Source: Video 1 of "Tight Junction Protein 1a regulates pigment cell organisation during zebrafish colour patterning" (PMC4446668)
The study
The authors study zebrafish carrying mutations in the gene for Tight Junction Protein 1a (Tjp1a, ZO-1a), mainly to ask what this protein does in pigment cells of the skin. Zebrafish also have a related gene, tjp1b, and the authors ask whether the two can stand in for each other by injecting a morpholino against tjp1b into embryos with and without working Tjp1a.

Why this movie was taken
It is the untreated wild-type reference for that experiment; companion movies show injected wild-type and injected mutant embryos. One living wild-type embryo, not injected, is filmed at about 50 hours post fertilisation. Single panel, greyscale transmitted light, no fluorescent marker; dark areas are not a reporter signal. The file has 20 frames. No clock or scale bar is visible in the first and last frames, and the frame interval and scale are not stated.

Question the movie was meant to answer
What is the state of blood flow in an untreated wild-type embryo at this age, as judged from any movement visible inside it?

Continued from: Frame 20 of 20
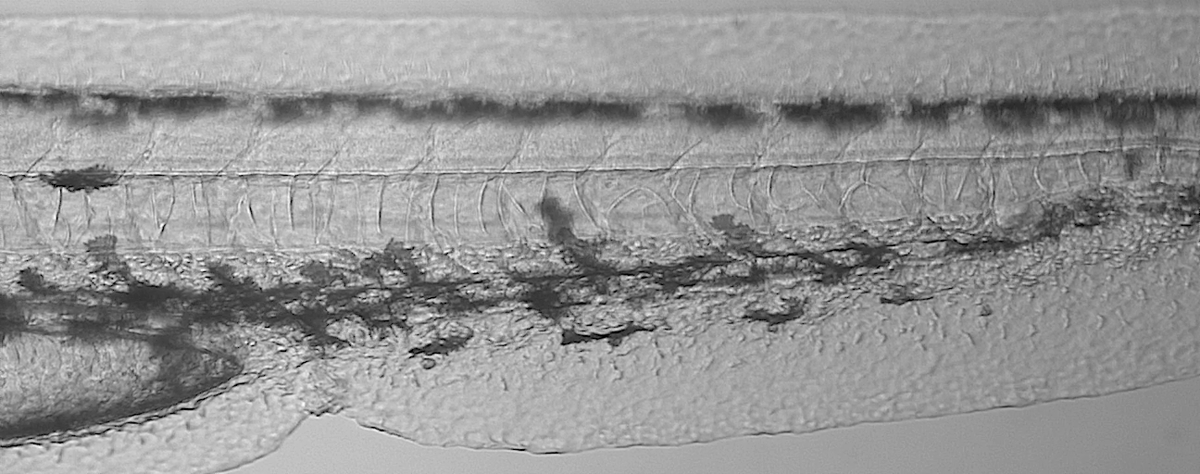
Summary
In this 50-hour wild-type tail, the heart drives blood tailward through the dorsal aorta beneath the notochord, and it returns headward through the caudal vein along the ventral edge of the tail. No interval is given, so times are frame numbers.

Aortic erythrocytes move tailward throughout, in surges. Flow is fast near frames 2 to 3, 9 to 10 and 16 to 17, and slow near frames 6 to 7, 13 to 14 and 19 to 20. Past the vent, cells cover about a third of the notochord's height per frame at the fastest and about a twentieth at the slowest. Profiles are drawn out along the vessel in the fast phases and compact in the slow ones, while fixed tissue stays equally sharp. The caudal vein runs more evenly, varying by less than about twofold, and peaks about one frame after the aorta.

Segmental vessels carry separate cells in opposite directions. Cells climb in the one just tailward of the isolated melanophore (frames 4 to 8), whereas in the next a single cell descends from frame 4 to frame 20. Past the vent another neighbouring pair does the same (frames 8 to 15). I saw no flow reversal, pooling or swelling.

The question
The movie answers it qualitatively: blood circulates in this untreated embryo. The movement is confined to vessels and directed, and notochord, melanophores and fin hold still, so neither twitching, drift nor rocking explains it. Evidence is strong for the aorta, caudal vein and several segmental vessels, and moderate for the posterior cardinal vein above the yolk extension, where pigment hides cells but flow is probably headward.

The surges recur about every seven frames, as a regular heartbeat would. Heart rate and absolute speed remain unknown without frame interval and scale, and peak aortic speed above the yolk extension could not be measured because cells move too far between frames. In the companion movies, the injected wild-type embryo also shows moving aortic blood, whereas the aortic position in the injected mutant shows no movement beyond that of fixed tissue. This embryo alone says nothing about Tjp1a or Tjp1b.

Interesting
1. Segmental vessels carry single cells while the aorta stays crowded. In a 2-day zebrafish model based on measured flow, red cells also make up far less of the volume in segmental vessels than in the caudal artery (PMC10721208), so sparse cells need not mean poor flow. One vessel farther tailward lets its cells only creep ventrally (frames 1 to 20). Confidence is high for sparse traffic and low for its cause. Imaging gata1:DsRed cells with a plasma tracer in kdrl:GFP embryos would separate narrow lumens from low pressure.

2. The aortic surge reaches the caudal vein late and strongly damped. The vessels between probably absorb it. If the heart beats near the 162 per minute reported for wild-type fish of about this age (PMC10721208), seven frames would last roughly 0.4 seconds. Confidence is high for damping, moderate for the one-frame delay and low for the time. High-speed recording of heart, aorta and vein with known timing would test it.

3. Toward the tail tip, the visible aortic column ends beside a pale rounded bulge under the notochord, where two busy segmental vessels rise. Farther tailward, at least two segmental vessels carry cells ventrally into the start of the vein. Blood may therefore turn back through dorsal loops here, or a direct link may be hidden by pigment or lie out of focus. Confidence is moderate for the downward flow and low for the route. Imaging the vessels in three dimensions in kdrl:GFP embryos would settle it.

4. Rounded cells under a ventral melanophore, and one ringed cell near the vein past the vent, stay put amid the traffic. They could be stromal cells, macrophages or blood stem cells in the haematopoietic niche. Confidence is high that they are stationary over this clip and low about identity. Time-lapse with cd41:GFP, mpeg1 and endothelial reporters would identify them.

